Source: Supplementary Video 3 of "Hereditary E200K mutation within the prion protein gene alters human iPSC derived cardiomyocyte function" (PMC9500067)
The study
The authors differentiate human induced pluripotent stem cells (iPSCs) into cardiomyocyte cultures. They compare cells from an asymptomatic carrier of the PRNP E200K mutation (which causes familial Creutzfeldt-Jakob disease) with cells from three control donors with no known disease mutation and one Down Syndrome donor, testing electrical activity, cell health and mitochondrial function.

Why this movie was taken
It belongs to a set of videos giving a first visual check of the differentiated cultures from each donor. By the paper's numbering and file order this one should be a control line; which of the three (HYS0103, KYOU-DXR0109B or RAH019A) is not stated. It is a single brightfield view from a Leica inverted microscope with a colour camera, with no fluorescent marker; dark and light areas are transmitted light only. No treatment is mentioned. Culture age (probably about two weeks or less of differentiation), frame interval and scale are not given, and no clock or scale bar is visible in the frames supplied.

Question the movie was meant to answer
Is there any contractile movement in this culture, and if so, where and with what timing?

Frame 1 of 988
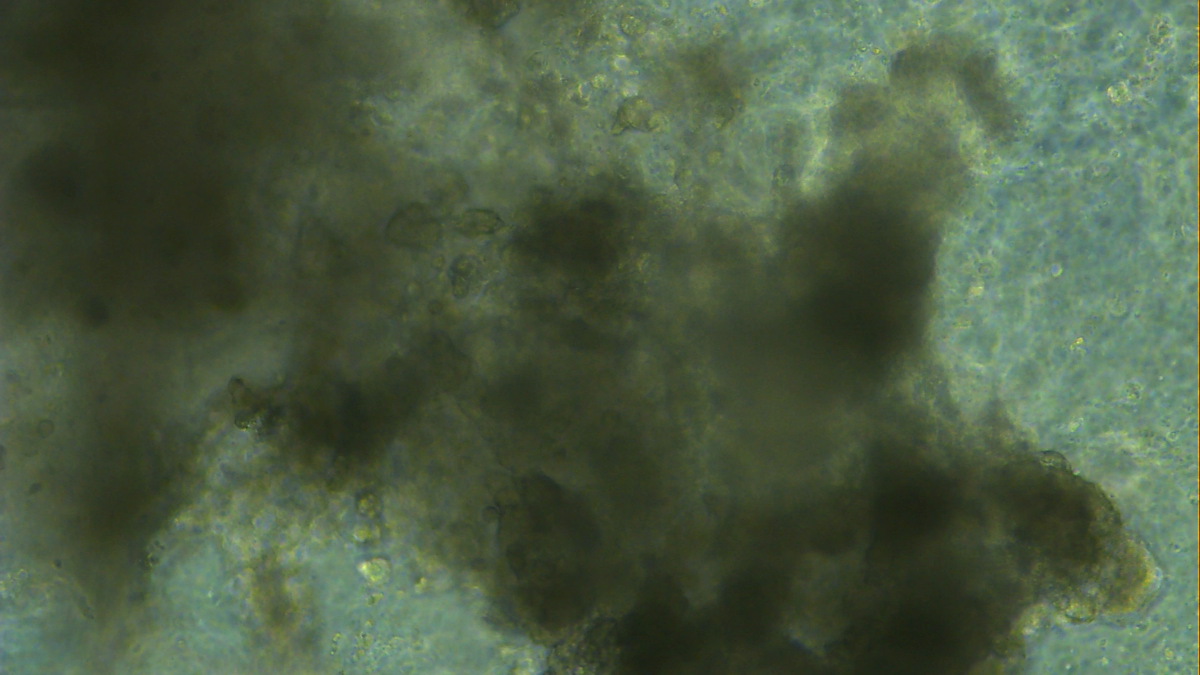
The culture has sorted itself into two tissues: a thin, confluent sheet of cells on the dish, and thick, multilayered aggregates piled on top of it. The aggregates block enough transmitted light to look dark, and parts of them blur because they rise out of the focal plane. A lobe with a crisp, rounded margin projects over the sheet, and small rounded, refractile bodies lie around the masses, probably loose or dying cells, which are common during differentiation.

In other iPSC cultures, such dense regions often hold the cardiomyocytes, while flat areas can include fibroblast-like or other non-muscle cells; without a marker, neither identity is established here. Immature cardiomyocytes typically fire spontaneously. Each action potential admits calcium through L-type channels, the sarcoplasmic reticulum adds more, and calcium binding to troponin lets myosin pull on actin; reuptake and extrusion of calcium then allow relaxation. Gap junctions pass the depolarisation between cells, so a coupled cluster shortens as one and drags whatever is attached to it.

The movie asks whether this presumed control culture has reached that working state. One frame cannot separate a resting tissue from a contracted or silent one. The lobe's edge and the boundary between aggregate and sheet are where rhythmic shortening and recoil should show best.

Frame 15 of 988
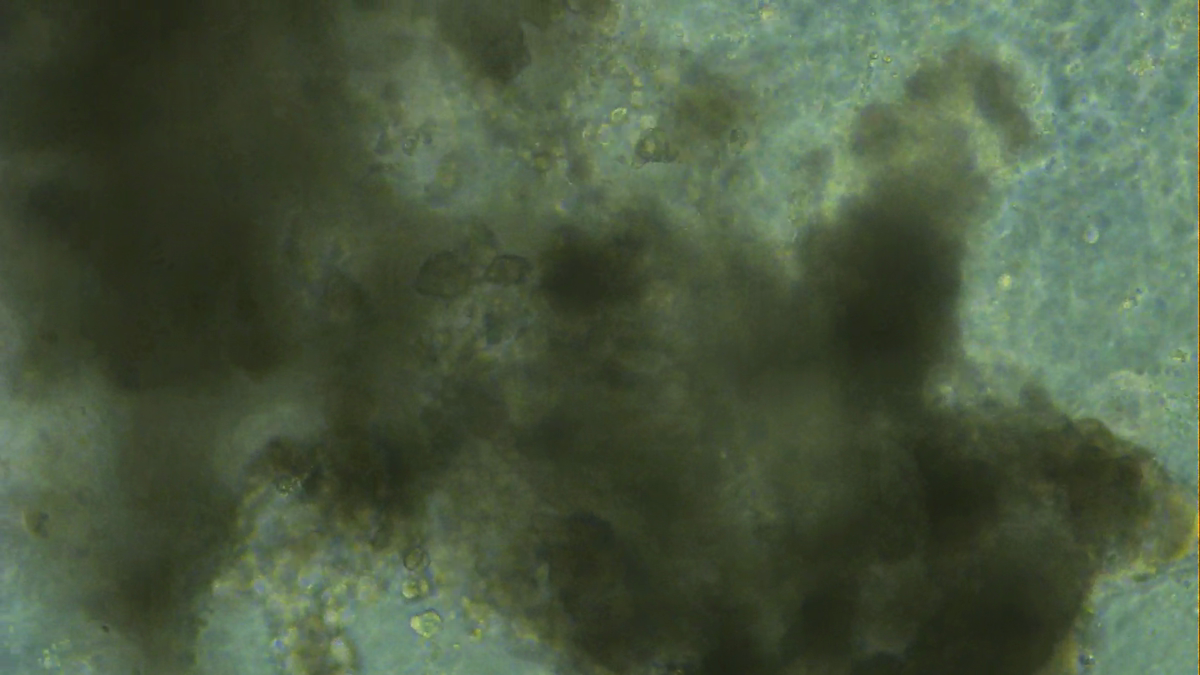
The aggregate visibly deforms, the first sign here that it may contain working, coupled cardiomyocytes. Around frames 6 to 8 the tissue bends abruptly: the slender arm swings toward the lobe and the thick mass below it leans over, furthest near frames 9 to 11. By frame 15 the arm has partly returned and the mass has straightened, while the lobe has swung back out and toward the arm. The attached cells on the dish hold their positions throughout, so this is tissue bending and not stage motion.

A quick pull with slower, partial recoil fits a calcium-triggered contraction followed by relaxation, with force passing through cell junctions and matrix. Small loose bodies lying above the dish cells shift with the aggregate, so they are probably dragged by it or by the medium it stirs. The lobe blurs, from tissue lifting or refocusing. Fluid flow bending a loosely anchored mass remains possible; one episode cannot show rhythm.

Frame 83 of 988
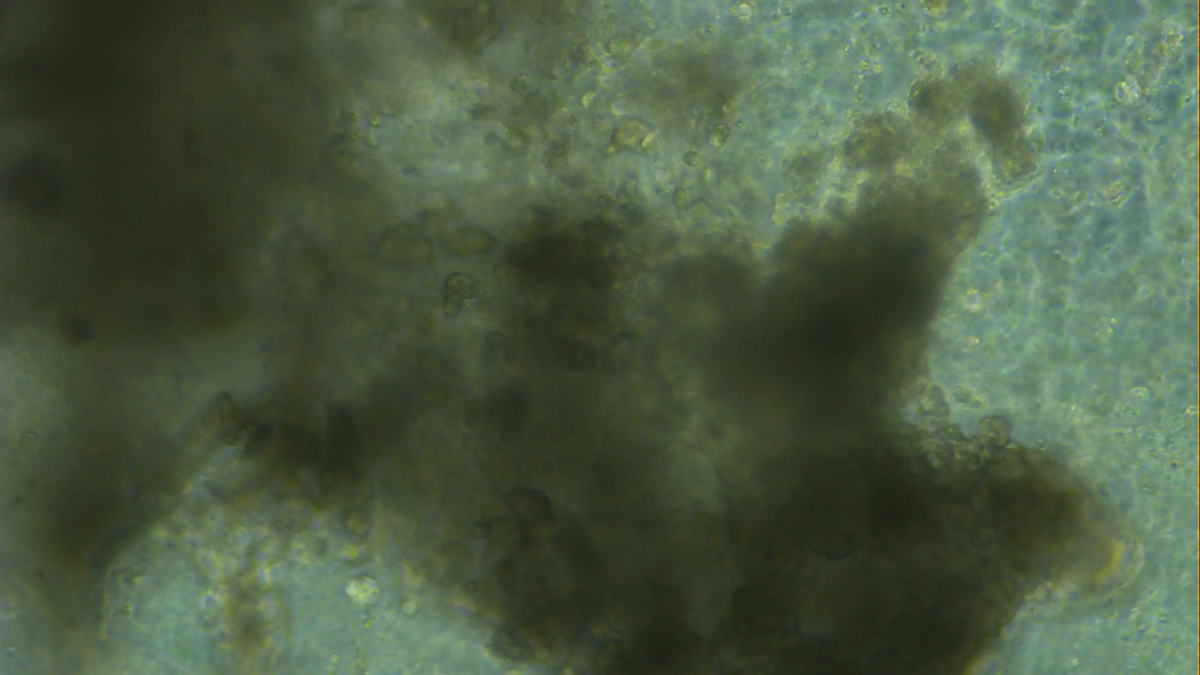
The aggregate now bends and recoils repeatedly, which makes spontaneous beating by coupled cardiomyocytes the best explanation. The thick mass below the arm stands upright at frames 26, 49 and 72 and leans over near 34–36, 59–61 and again by 83, with the lobe drawing back in the leaning state, furthest at frame 83. With the first bend near 9–11, the contractions come about 25 frames apart with none missing. The leaning state is probably contraction and the upright one relaxation, when calcium is cleared and stretched matrix and neighbouring tissue pull the mass back.

Between 72 and 83 the lobe, the centre of the aggregate and its far lower border all draw back the same way, while the arm moves much less. The cells attached to the dish stay still, so the microscope has not moved and the force hardly reaches them. Fluid flow now looks unlikely, because random currents would not return the tissue at such even intervals. The beat at 34–36 pulls the tissue further than the one at 59–61, so strength varies from beat to beat.

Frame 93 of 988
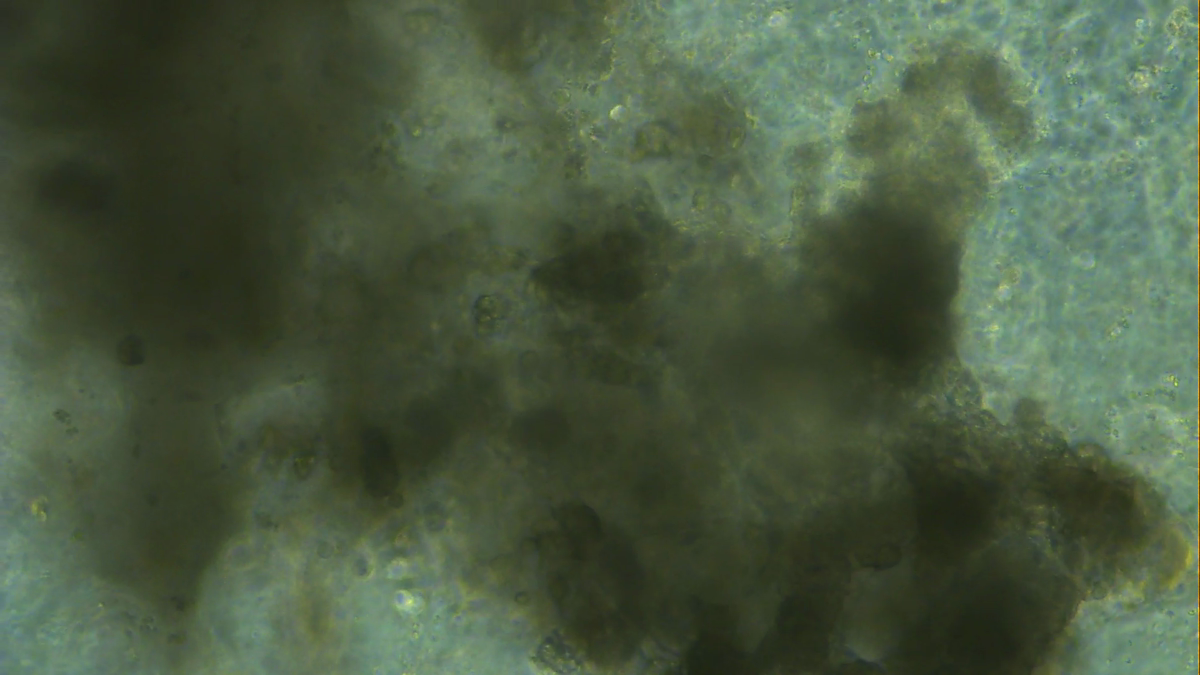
The contracted aggregate is now relaxing: it draws in slightly further up to frame 85, then lengthens in one continuous movement through frame 93. The lobe extends quickly at first and then more slowly while the thick mass straightens, as expected when calcium is cleared, cross-bridges release and elastic tissue recoils. The lower border descends and small loose bodies above the dish move with the recoil, probably carried by it, while the attached cells beneath do not move. The arm again moves little. Clefts between clumps in the lobe become clearer, perhaps because it spreads and thins, though a focus change could contribute.

Relaxation lasts at least eight frames. The turn at 85 follows those near 10, 35 and 60, so the tissue has contracted about every 25 frames, including the first bend. Such even spacing is expected when one pacemaking region drives a coupled cluster. The rate in seconds is unknown.

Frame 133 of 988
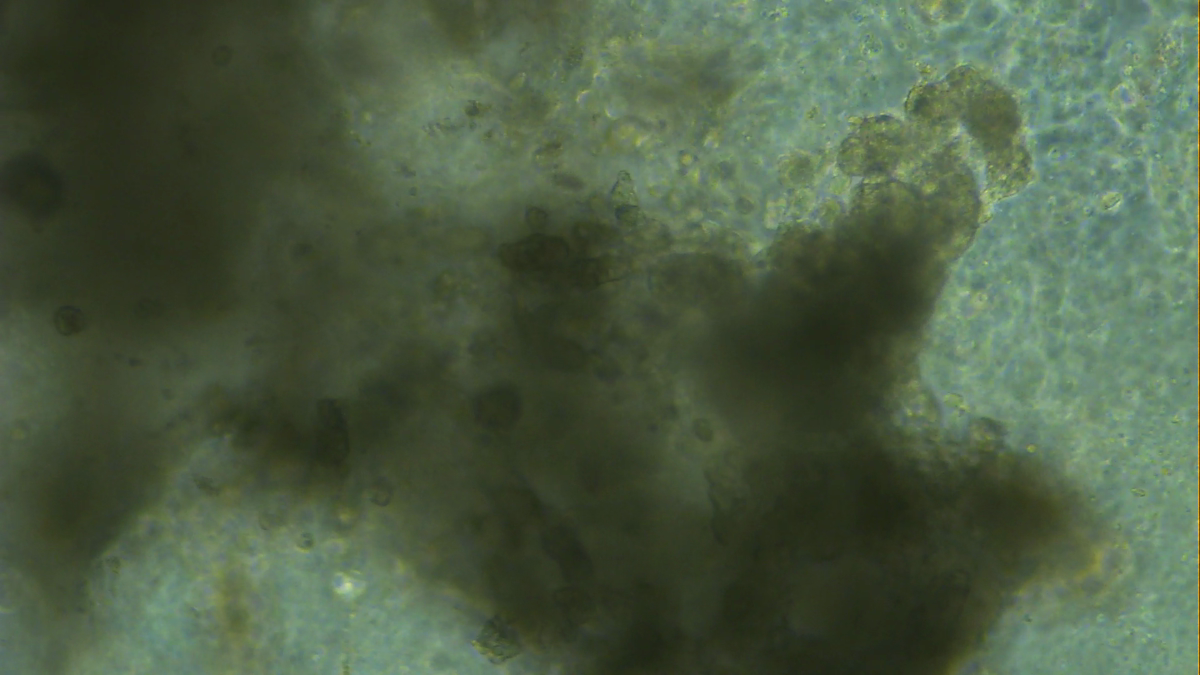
The culture beats twice more: the aggregate contracts, relaxes and contracts again. From upright at frame 100, the thick mass leans furthest near 109 while the lobe draws back, and it is already straightening at 113. Both have recovered by 120 and stay extended at 126, then frame 133 catches a much stronger pull, close to its peak. Lobe and far lower border travel roughly twice as far as in the beat at 109. The lobe blurs in both contractions while the arm sharpens, so the tissue may be tilting vertically, although refocusing could add to this.

At frame 133 the tissue far from the lobe is displaced in the same direction as the lobe, toward and past the large dark aggregate, while the arm lags. The central mass may therefore be pulled from elsewhere, with the arm held back by its attachment. The active cardiomyocytes remain unlocated.

Turning points near 85, 109 and 134 keep the 25-frame cycle. Pulls at 34, 84 and 134 have been stronger than those at 59 and 109, so every second beat has moved the tissue further so far, either because contraction alternates in strength or because a second pull adds to it.

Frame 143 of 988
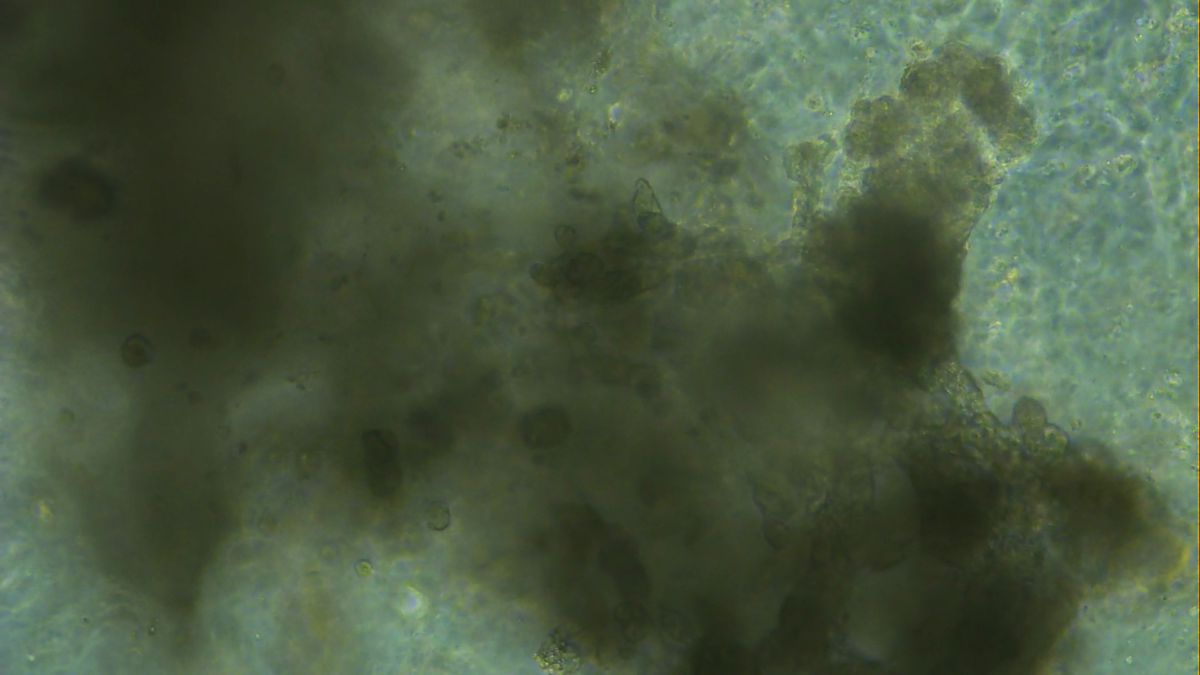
The aggregate is relaxing after the strong contraction noted at frame 133: tissue far from the lobe is still drawn slightly further by 135, then recoil begins. The lobe and this distant tissue return quickly to frame 140 and more slowly to 143, much like the earlier relaxation. This probably reflects falling calcium, cross-bridge release and elastic recoil. The thick mass straightens, and the arm swings away from the lobe, reopening the gap. Clefts and a rounded bulge sharpen at the lobe's base while the arm blurs, fitting reversal of the tilt.

The large aggregate also recoils, a little over half as far as the lobe, while the far lower border moves further than either and the arm swings in a different direction. I earlier treated the large aggregate as where the pull was directed, but it is itself displaced, so the driving cells may lie beyond the view. The attached cells on the dish stay still, so none of this is movement of the field.

Turning points near 85, 109 and 134–135 keep the beat at about 25 frames.

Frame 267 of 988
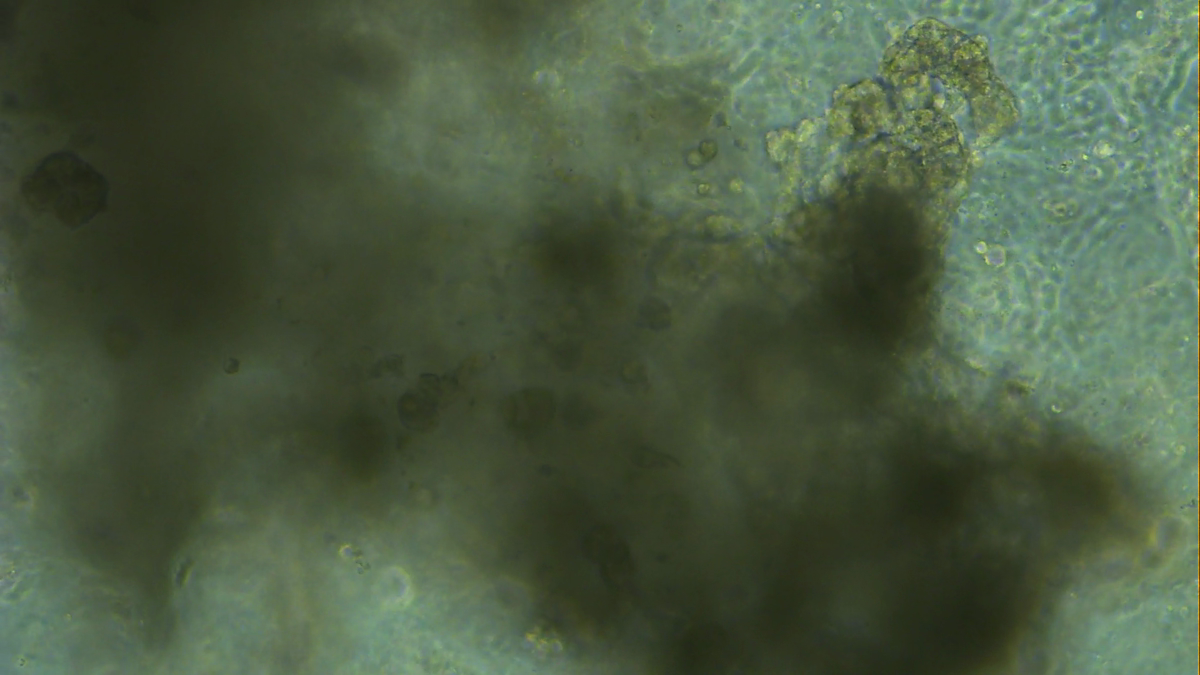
The culture contracts five more times, near frames 159, 184, 209, 234 and 259, with no beat missing from the 25-frame cycle. In each, the thick mass leans and carries the arm with it while the lobe draws back and the notch between them tightens; the mass is upright again at 226, 246 and 267, between beats. This steadiness fits a single pacemaking region driving coupled cardiomyocytes. These contractions reach similar depths, without the strong pulls seen at 84 and 134.

A second, slower movement shows up between beats. Near 173, 223 and by 267 the upright aggregate, arm and lobe all shift back together, then return, about 50 frames apart. The cells attached to the dish do not shift, so this is displacement of the raised tissue and not drift of the field. It could be a separately timed contracting region outside the view pulling the whole layer; motion of the medium is an alternative. A slow shift coinciding with a beat would also explain why 84 and 134 looked stronger.

The arm sharpens while the lobe's base blurs as focus moves toward the dish; focus therefore weakens the tilt I inferred earlier from blur. The driving cardiomyocytes remain unlocated.

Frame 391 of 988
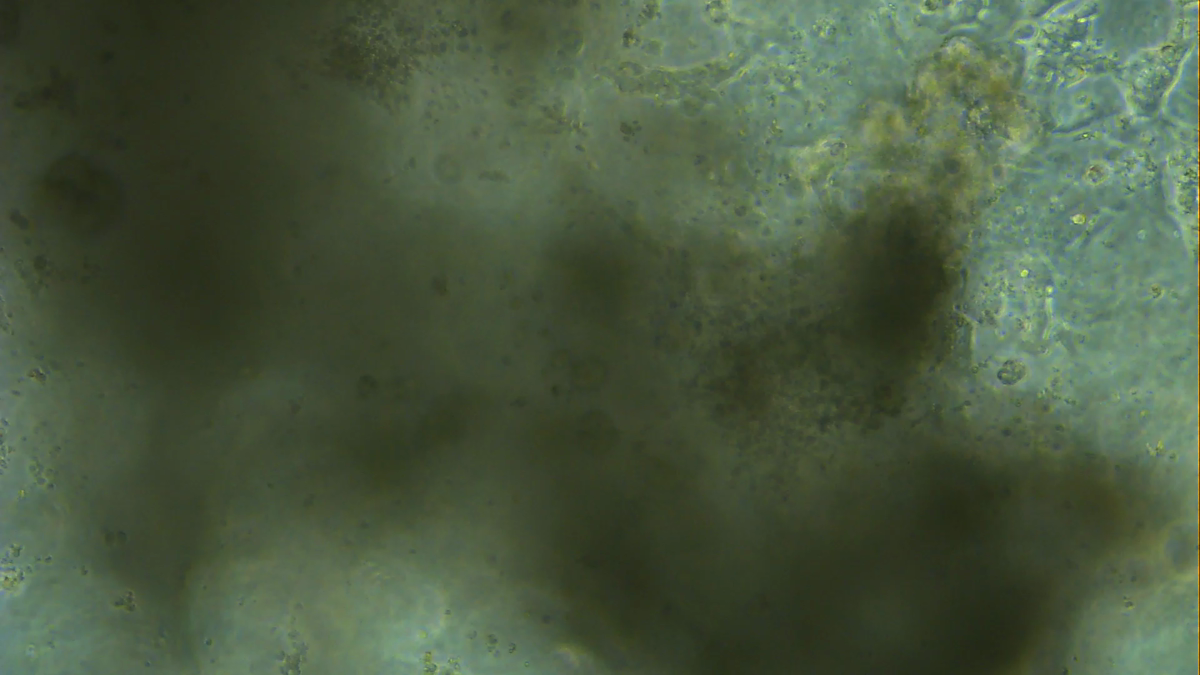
The aggregate beats five more times, near frames 284, 309, 334, 359 and 384, over a base of cells that stays still. The focus has dropped to the dish, revealing broad, flat cells with distinct borders and spindle-shaped cells beside the mass, probably non-muscle support cells. Above them the thick mass leans hard and its arm swings toward the lobe at each beat, then stands upright between beats, as at 329 and 391. The rounded and spindle cells hold their positions through every lean and recovery.

The stage is therefore not moving, and the contractile force mostly bends raised tissue, with little displacement of the firmly attached cells next to it.

The beat at 359 draws the mass back clearly further than those before and after it. Slower shared shifts of the whole raised tissue recur near 322, when the mass is upright, and near 363, about when the strong beat falls. That timing supports the idea that a strong beat is an ordinary contraction adding to the slower shift. A second contracting region with its own rhythm could produce it, but its source is not visible.

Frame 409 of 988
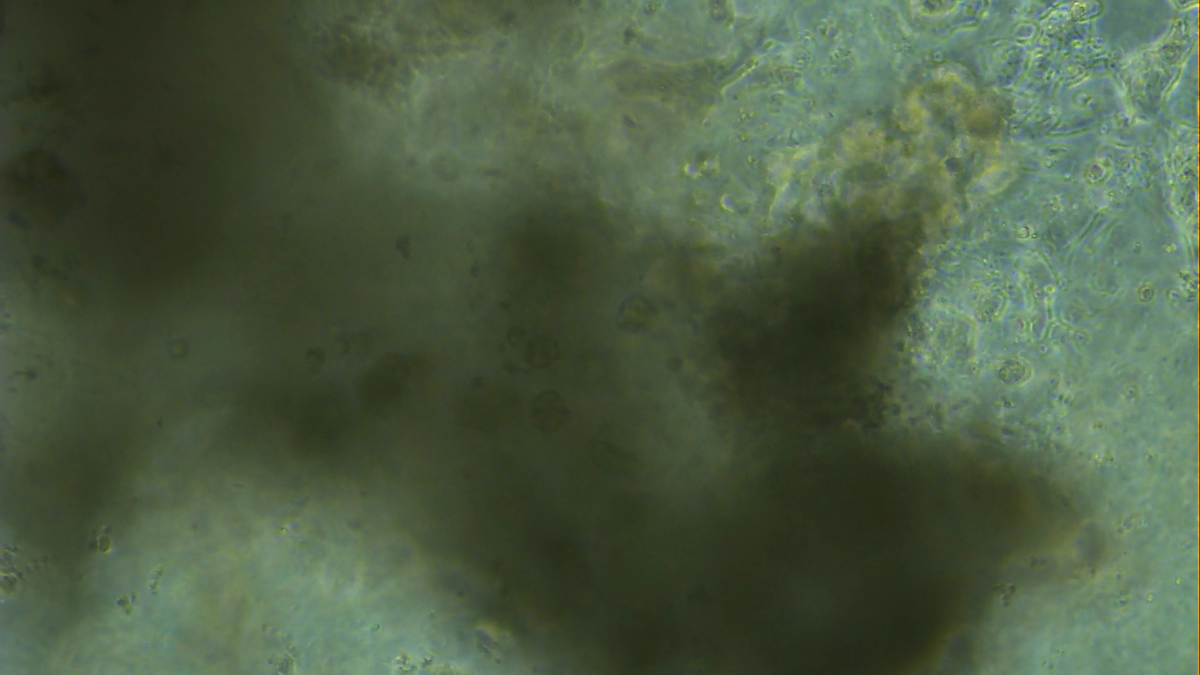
The aggregate goes from the end of a relaxation into a new contraction, so the culture is still beating. The lobe and thick mass extend slightly until about frame 397, then reverse by 400 and draw in, with most of the movement between 403 and 409. The mass leans over and the lobe withdraws, uncovering cells in the notch between them. The rounded cell on the dish beside that notch stays put, so again this is not stage motion.

The lobe and the far lower border travel furthest, the thick mass and the large aggregate about half as far, all in roughly the same direction, while the arm dips. Both ends of the aggregate therefore move together the same way, which looks less like shortening toward a point within view than like raised tissue being drawn toward something beyond it. Tilting could contribute.

This is a strong pull, deeper than the beat near 384 that preceded it. It falls about 45 frames after the slow shift near 363, so the slower movement is probably adding to it again. A contraction near 409 fits the 25-frame cycle.

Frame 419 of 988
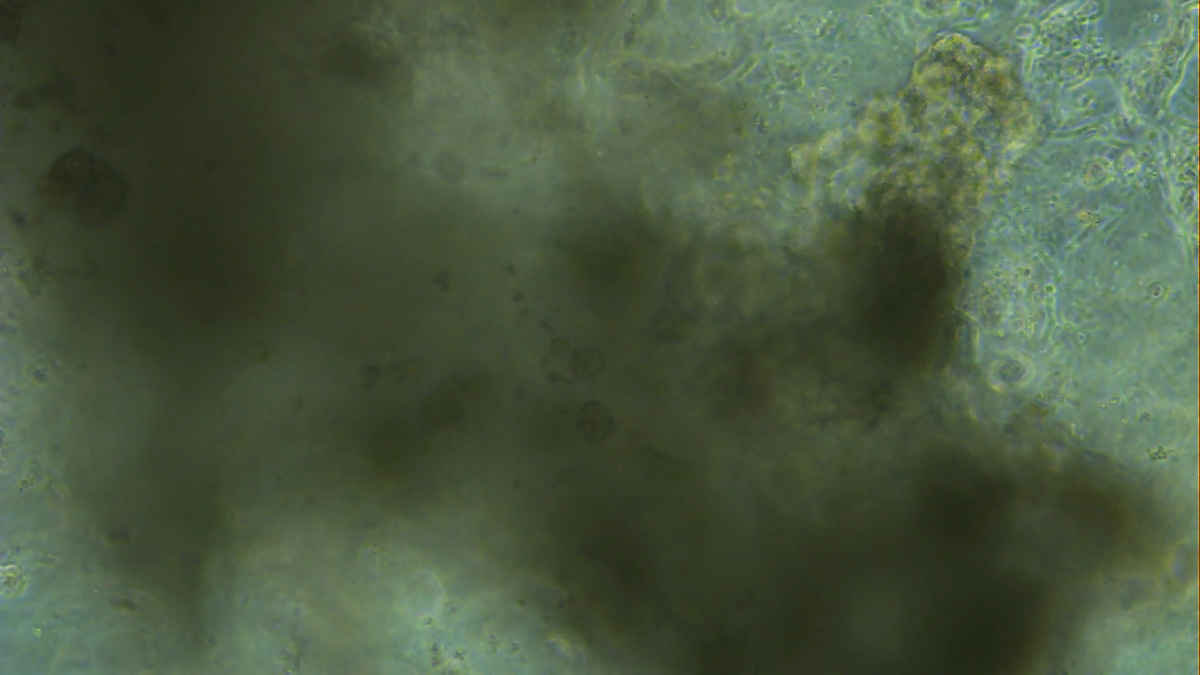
The aggregate passes its contraction peak and relaxes. The lobe's tip has already turned back by frame 411, moves fastest until 412, then slows until it barely advances after 416. This decelerating recoil fits calcium removal releasing cross-bridges while stretched matrix and neighbouring tissue restore length. The mass straightens, re-covering cells in the notch, and the arm rises and sharpens, probably by tilting back into focus. Both this rounded notch cell and a small body on the dish at the far side stay put, so the raised tissue is moving.

The recoil mirrors the contraction: the large aggregate returns about half as far as the lobe, but the far lower border returns at least as far. The tissue is therefore released at both ends at once, as if a pull from beyond the view had slackened; passive levering about a firmer attachment also remains possible.

The peak falls near 409–410, 25 frames after the beat near 384 and on the cycle followed since the start.

